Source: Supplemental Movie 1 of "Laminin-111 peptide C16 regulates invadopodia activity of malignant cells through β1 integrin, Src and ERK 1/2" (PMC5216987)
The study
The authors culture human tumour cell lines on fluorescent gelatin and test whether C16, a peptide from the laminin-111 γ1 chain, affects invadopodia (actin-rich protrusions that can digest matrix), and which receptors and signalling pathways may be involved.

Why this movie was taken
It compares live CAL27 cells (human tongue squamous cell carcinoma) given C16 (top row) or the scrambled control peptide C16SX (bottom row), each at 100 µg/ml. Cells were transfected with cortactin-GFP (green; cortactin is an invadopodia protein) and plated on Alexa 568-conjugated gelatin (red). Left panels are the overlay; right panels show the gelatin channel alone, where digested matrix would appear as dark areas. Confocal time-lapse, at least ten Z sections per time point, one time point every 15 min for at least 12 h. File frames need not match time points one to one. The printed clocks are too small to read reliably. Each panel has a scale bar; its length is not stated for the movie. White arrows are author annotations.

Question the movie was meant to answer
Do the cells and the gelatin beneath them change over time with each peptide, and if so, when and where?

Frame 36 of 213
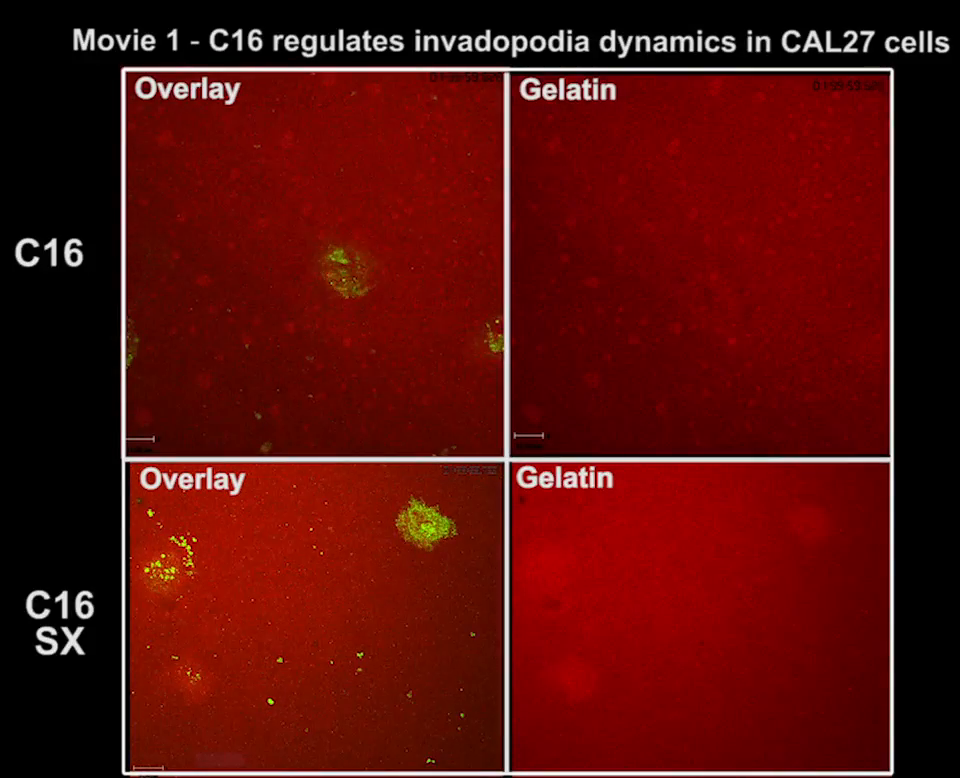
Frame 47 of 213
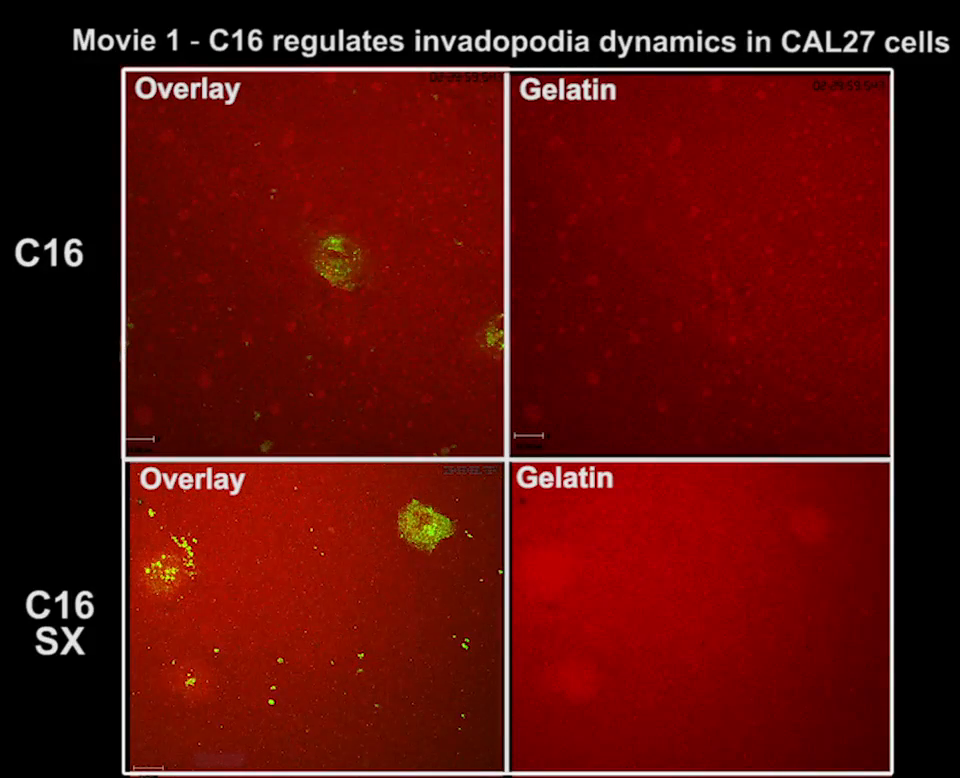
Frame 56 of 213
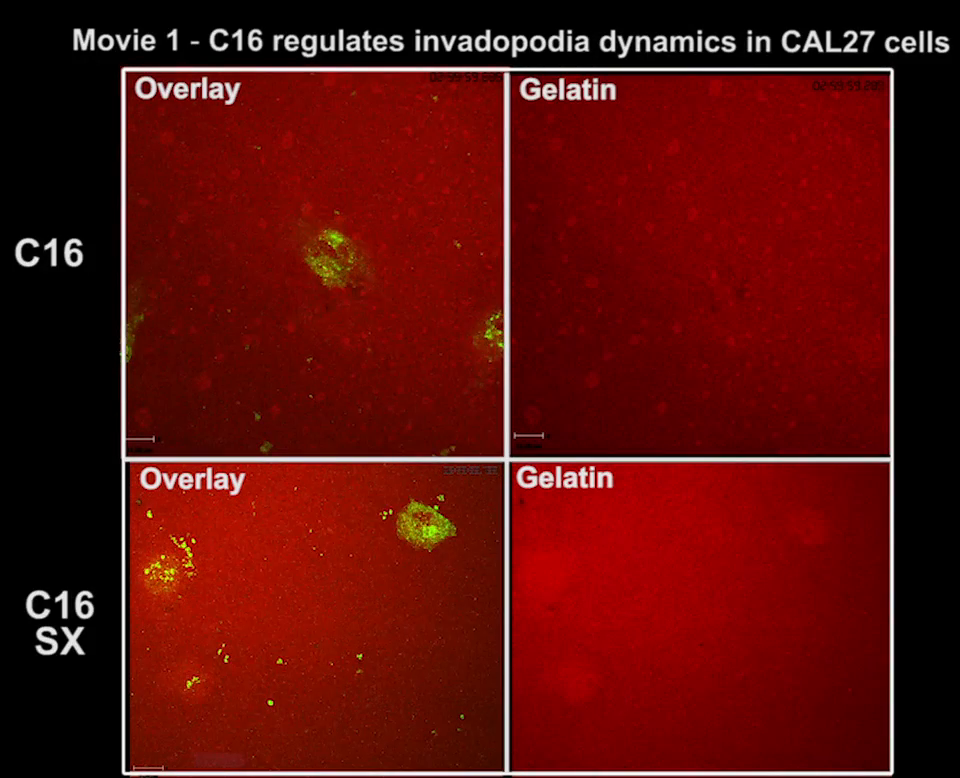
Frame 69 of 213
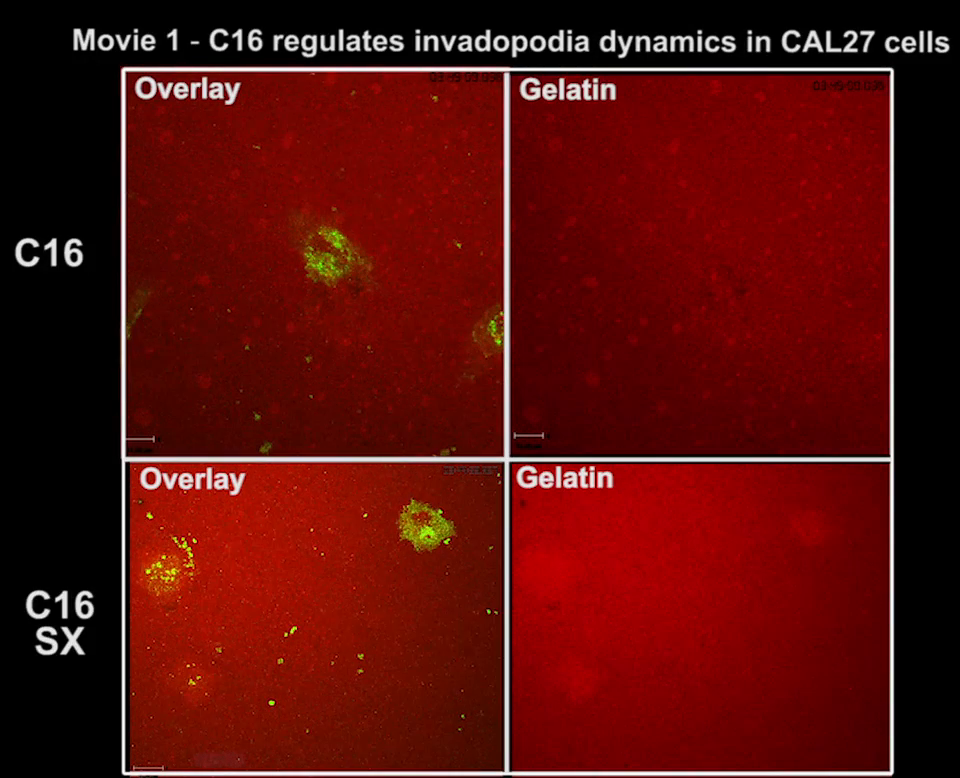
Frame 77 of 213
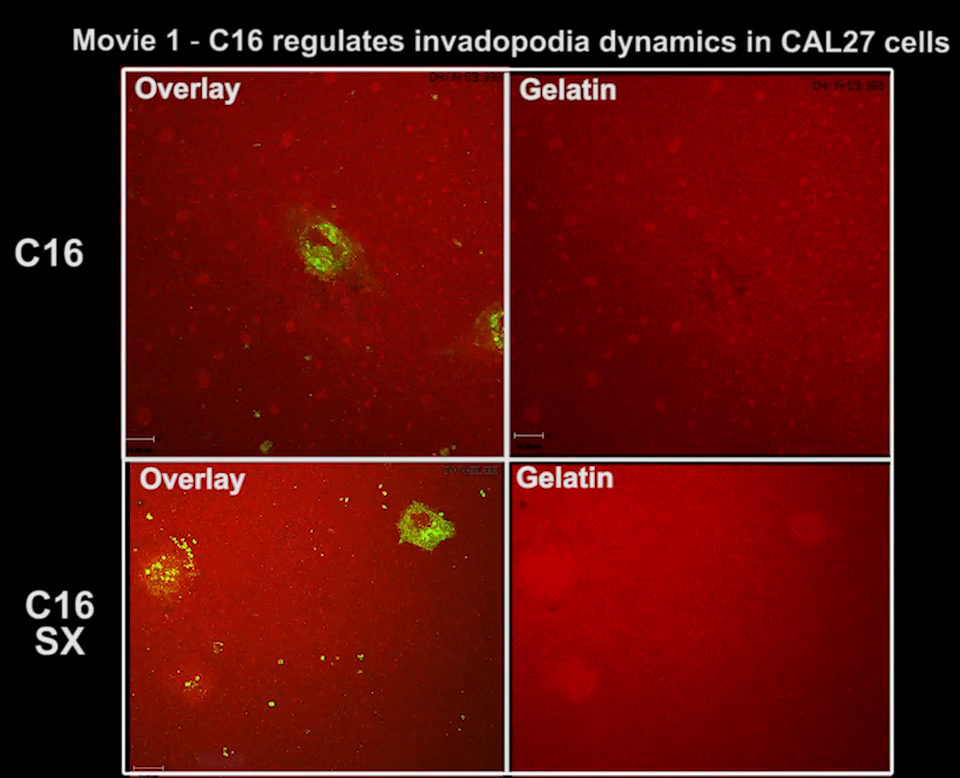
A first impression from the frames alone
Growing, lasting gelatin loss begins hours before it is annotated. Seen: faint fixed flecks near frame 36, distinct by 56, joined into a band by about 104, then a branched patch with an upper arm by 138-145. They stay in place as the cell moves and part is uncovered at 159. The author arrow appears only near frame 97. No control cell leaves a similar mark. Inference: local pericellular proteolysis with a lag of about 2 h, possibly promoted by C16. This is the expected outcome, from one cell. Tearing is not excluded.

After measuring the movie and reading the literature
Gelatin loss under a C16-treated cancer cell
Under one C16-treated cancer cell the fluorescent gelatin begins to darken about two hours into the recording and the patch grows for about seven more hours, which is ordinary matrix digestion that the paper already shows for this very cell and plots over time.

Two tests the interpretation needs cannot be run: no movie has a protease inhibitor, and a C16 effect cannot be judged from one measured cell. What follows is therefore about what one cell did.

Invasive tumour cells digest the matrix beneath them, and dye-labelled gelatin records this as lasting dark holes. The first reader saw a mark grow under one C16-treated CAL27 cell well before the authors' arrow. It is real in 1 of 1 fully visible C16 cell; two cells cut by the panel edge show none, nor do 3 of 3 C16SX cells.

Enlarged clocks give 2.0 h for frame 36 and 5.5 h where the arrow enters. The film does not drift. Against 400 shifted copies of the early mask, gelatin is 4% darker than its surroundings at 2 h (z -3.4) and 12% at 4 h, with borderline dips from 1 h. With the arrow excluded, dark area rises from 82 px at 2 h to 886 at 6 h and 1882 at 9.25 h, then levels off. An upper arm starts before 6 h as the cell moves.

Shading does not explain it: the cell lay over the site at first, and about half the early mask was outside the cell at 3-5 h and still dark. Against simple persistence, 290 of 650 early pixels brighten again after 9.25 h as the bright cell body returns; overlying fluorescence is the likely reason.

The control is weak. A pasted copy of the defect would have been found, but C16SX cells barely move or spread and red is raised beneath them.

Dark gelatin appears at C16-treated comparison cells in 4 of 4 other movies, growing overall in 3; Movie 4 does not. Three are dark from the first frame, so the lag does not repeat. U0126-treated HT1080 cells also gain some dark area (0 to 283 px). Cells sat on gelatin 3-6 h before imaging.

Local proteolysis is the best explanation (about 0.9, inferred); tearing is not formally excluded. None of it is new. Figure 3A shows this same cell, with flecks at 4 h, and Figure 3B plots ten cells. The text names 6 h for CAL27, yet Figure 5D has C16 plus vehicle about 6-fold up by 2 h. Gelatin loss following cortactin is known live in melanoma (PMC10006204), and live degradation in squamous carcinoma cells (PMC4430312). A sound, expected, published result.

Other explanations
1) Tearing or displacement of gelatin. For: no inhibitor test; bright rim below the patch. Against: gradual deepening in fixed flecks, nearby gelatin specks stay put. About 0.07. 2) Shading, focus or bleaching under the cell. Against: site covered at 0-1.5 h without strong darkening, cell-free pixels dark at 3-5 h. About 0.02. Shading does remain possible for the very dark first frame of Movie 3. 3) Pre-existing flaw. Against: 0.99-1.00 in the first 0.75 h. About 0.01. 4) Compression: affects single points (1.5, 7.5 h), not the trend. 5) Late brightening: bleed-through or internalised gelatin lying above the pit, not separable; repair unproven. 6) C16 versus C16SX contrast may reflect poor cell state: control cells hardly spread or move and have raised red beneath them.

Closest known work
Nearest: PMC5216987 (source, opened): same cell, same patch, and population time course; left over is only the finer onset time in one cell. PMC10006204 (passages read): cortactin-dsRed on fluorescent gelatin every 15 min for 24 h; cortactin appears minutes before local gelatin loss; melanoma, single invadopodia, no C16. PMC4430312 (passages read): live HN5 squamous carcinoma cells on TRITC-gelatin; podoplanin rings precede degradation; no peptide. PMC5099927 and PMC4806363 seen only as search entries.

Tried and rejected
Drift, pre-existing flaw, brightness flicker and shading tested as the cause and rejected. A first early mask overlapped its test times and was replaced. The first cell segmentation picked the panel label at some times; its coverage values were discarded. The arrow in the counting region was suspected of inflating counts; excluding it lowers late counts by about 10% or less and leaves the curve. Insensitivity of the control panel tested by pasting and rejected. 'All movies show a growing patch' rejected: Movie 4 does not grow overall. Gelatin repair rejected as unproven.

